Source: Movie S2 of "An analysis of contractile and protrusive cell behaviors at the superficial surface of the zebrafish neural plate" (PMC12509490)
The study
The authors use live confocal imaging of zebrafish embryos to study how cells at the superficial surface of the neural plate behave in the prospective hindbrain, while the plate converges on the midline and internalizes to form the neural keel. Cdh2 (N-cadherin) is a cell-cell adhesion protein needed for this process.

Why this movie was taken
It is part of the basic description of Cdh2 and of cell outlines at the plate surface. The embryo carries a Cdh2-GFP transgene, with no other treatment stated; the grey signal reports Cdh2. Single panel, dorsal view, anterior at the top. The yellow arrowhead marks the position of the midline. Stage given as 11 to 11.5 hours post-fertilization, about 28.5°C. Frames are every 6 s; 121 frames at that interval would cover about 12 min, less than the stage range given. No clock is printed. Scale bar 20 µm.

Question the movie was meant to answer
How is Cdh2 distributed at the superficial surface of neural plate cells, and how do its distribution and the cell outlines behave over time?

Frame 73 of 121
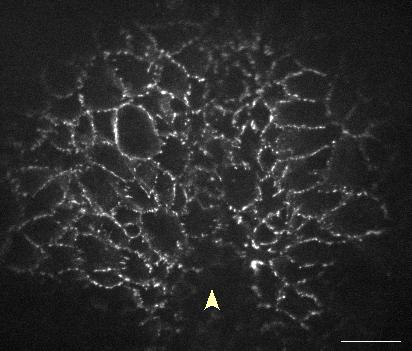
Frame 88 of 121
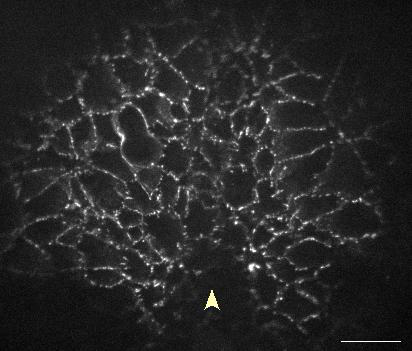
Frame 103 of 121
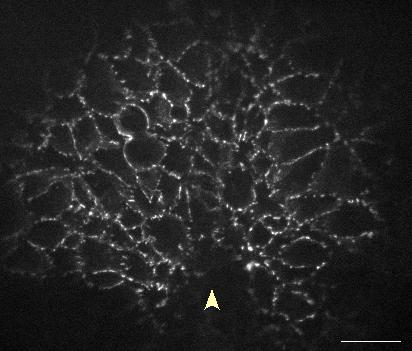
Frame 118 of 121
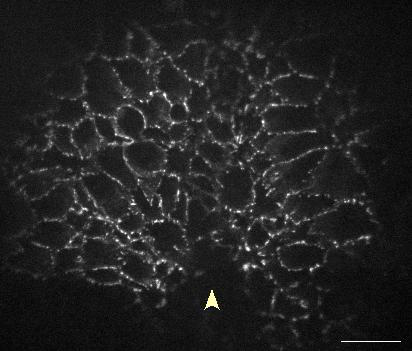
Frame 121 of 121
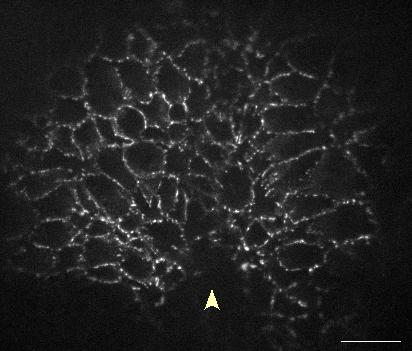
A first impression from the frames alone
Furrow ingresses lateral-first, then evens out, while Cdh2 stays strongly unequal on the two sides. Seen: the lateral side dents first and deeper. The medial notch then catches up until the two are about equally deep, yet a bright Cdh2 fold marks only the lateral side and the medial edge stays faint. Known: junctional attachment can make cytokinetic rings close unevenly in epithelia. Inference: geometric asymmetry is transient while adhesion asymmetry persists, so Cdh2 level and resistance to ingression are not simply coupled. The bright side was also the broad, bright border before furrowing, so the difference may be inherited rather than caused by the furrow.

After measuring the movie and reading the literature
Dividing cell keeps unequal cadherin beside its furrow
In one dividing neural plate cell of one zebrafish embryo, the two sides pinch in almost equally, while the Cdh2 signal becomes about three times brighter on the outer side of the pinch than on the side facing the midline.

This rests on one dividing cell in one embryo. The tests needed to explain it, a uniform membrane marker, z-stacks, more divisions and cdh2 loss, cannot be run on these files.

The early zebrafish neural plate narrows as cells joined by Cdh2-rich spots. One large superficial cell, left of the midline, rounds, lengthens roughly head to tail and divides. The first reader saw the furrow dent first and deeper laterally, the medial side catch up, and Cdh2 stay brighter laterally.

The timing part mostly fails. With six outline settings the medial notch is slightly deeper at frames 76-80 in all six, signs are mixed at 81-85, and a lateral lead appears at 86-105 in all six, never above 0.6 micrometre, under two pixels. At the end five of six still give a tiny lateral lead. Measured from the line between the future daughters, the tips travel 4.4 and 4.2 micrometres. The furrow is nearly symmetric; the lateral dent looks dominant because it is bright and sharply folded.

The Cdh2 part holds as image signal. The lateral-to-medial ratio at the tips rises from 2.2 at frames 76-80 to 3.4-3.75 at the end; medial signal falls 61%, lateral 38%, bright junctions about 13%. The rim is already unequal before furrowing, 1.2 at frame 1 and 2.2 at frame 70. Against a simple inheritance, contour peaks are equal over frames 1-30: the lateral border is then broader, not brighter. Early medial loss is also close to the general fade, and lateral pixels are partly clipped.

The likeliest cause, untested, is local context. Laterally one continuous Cdh2-bright border is folded in; medially the furrow opens near a meeting point of several neighbours with sparse puncta. A tilted membrane and tight packing in the fold could supply much of the ratio. Whether adhesion and furrow resistance are uncoupled cannot be told.

No usable furrow was found in four other movies. Rounded cells in Movie S1 have uneven Cdh2, but not on a consistent side. The paper's text has no passage on division, and Fig 4E appears to class this cell as oscillating. Cadherin loss in mitotic rounding is known in fly epithelium, and uneven furrowing along the depth axis in Xenopus. What is left is a modest single-cell description.

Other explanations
1. Membrane tilt or fold optics set the ratio. For: broad lateral band in f1-50, equal peaks at first; tightly packed membranes in the fold. Against: brightest-10-pixel tip ratio reaches 3.6 when the band is thin, though folding could still add. About 40% as a major contributor.
2. True in-plane unilateral furrowing, lateral leading. For: lead up to 0.58 um at f91-105, 6 of 6 outlines. Against: medial deeper in 6 of 6 at f76-80; equal total travel. About 10%.
3. Cdh2 recruited to the lateral furrow. For: lateral tip signal flat (88-97) to f105 while the field fades. Against: falls 38% by the end; no clear absolute gain; clipping. About 15%.
4. Selective medial loss of Cdh2 in division. For: medial tip -61% from f76-80 against about -13% in bright junctions. Against: lateral tip also falls 38%; before furrowing medial loss is near the general fade; focus or neighbour tilt would look alike. About 25%.
5. Drift, bleaching or splice. Against: same-frame comparison, no jumps. Under 5%.
These overlap; they are not exclusive.

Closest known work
Nearest opened: PMC7132200, E-cadherin and Armadillo fall as Drosophila wing epithelial cells round for mitosis and re-form after cytokinesis. Same: junctional cadherin changes in division. Different: N-cadherin, zebrafish, unequal on the two sides in the plane.
PMC3798187 (opened): Xenopus gastrula epithelial furrows ingress asymmetrically from baso-lateral to apical, tip devoid of C-cadherin. Different axis; here the lateral tip is cadherin-bright.
PMC12013513 (abstract only): unilateral furrowing and anillin in the C. elegans zygote, without cell junctions.
PMC5361196 (opened, keywords gave no passage; abstract only used): cadherin tension similar in dividing and non-dividing Xenopus cells.
PMC6372647 (opened): same group, Cdh2 and myosin in internalization; no plate-stage furrow in the passages retrieved.
Left as new: only the description of one zebrafish neural plate furrow with a ~3x in-plane Cdh2 signal difference.

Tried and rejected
First watershed split the cell internally; replaced by a propagated mask. A fixed-axis line profile gave medial movement earlier than lateral, but its lateral point sat on the search edge (t = -8), so it was not used. Looked for furrows in S1, S7, S8, S9; none usable. Frame jumps and clipping checked. Searches in checks did not surface an in-plane unequal N-cadherin furrow; Drosophila adhesion-disengagement papers recalled from memory did not come up and were not tested.

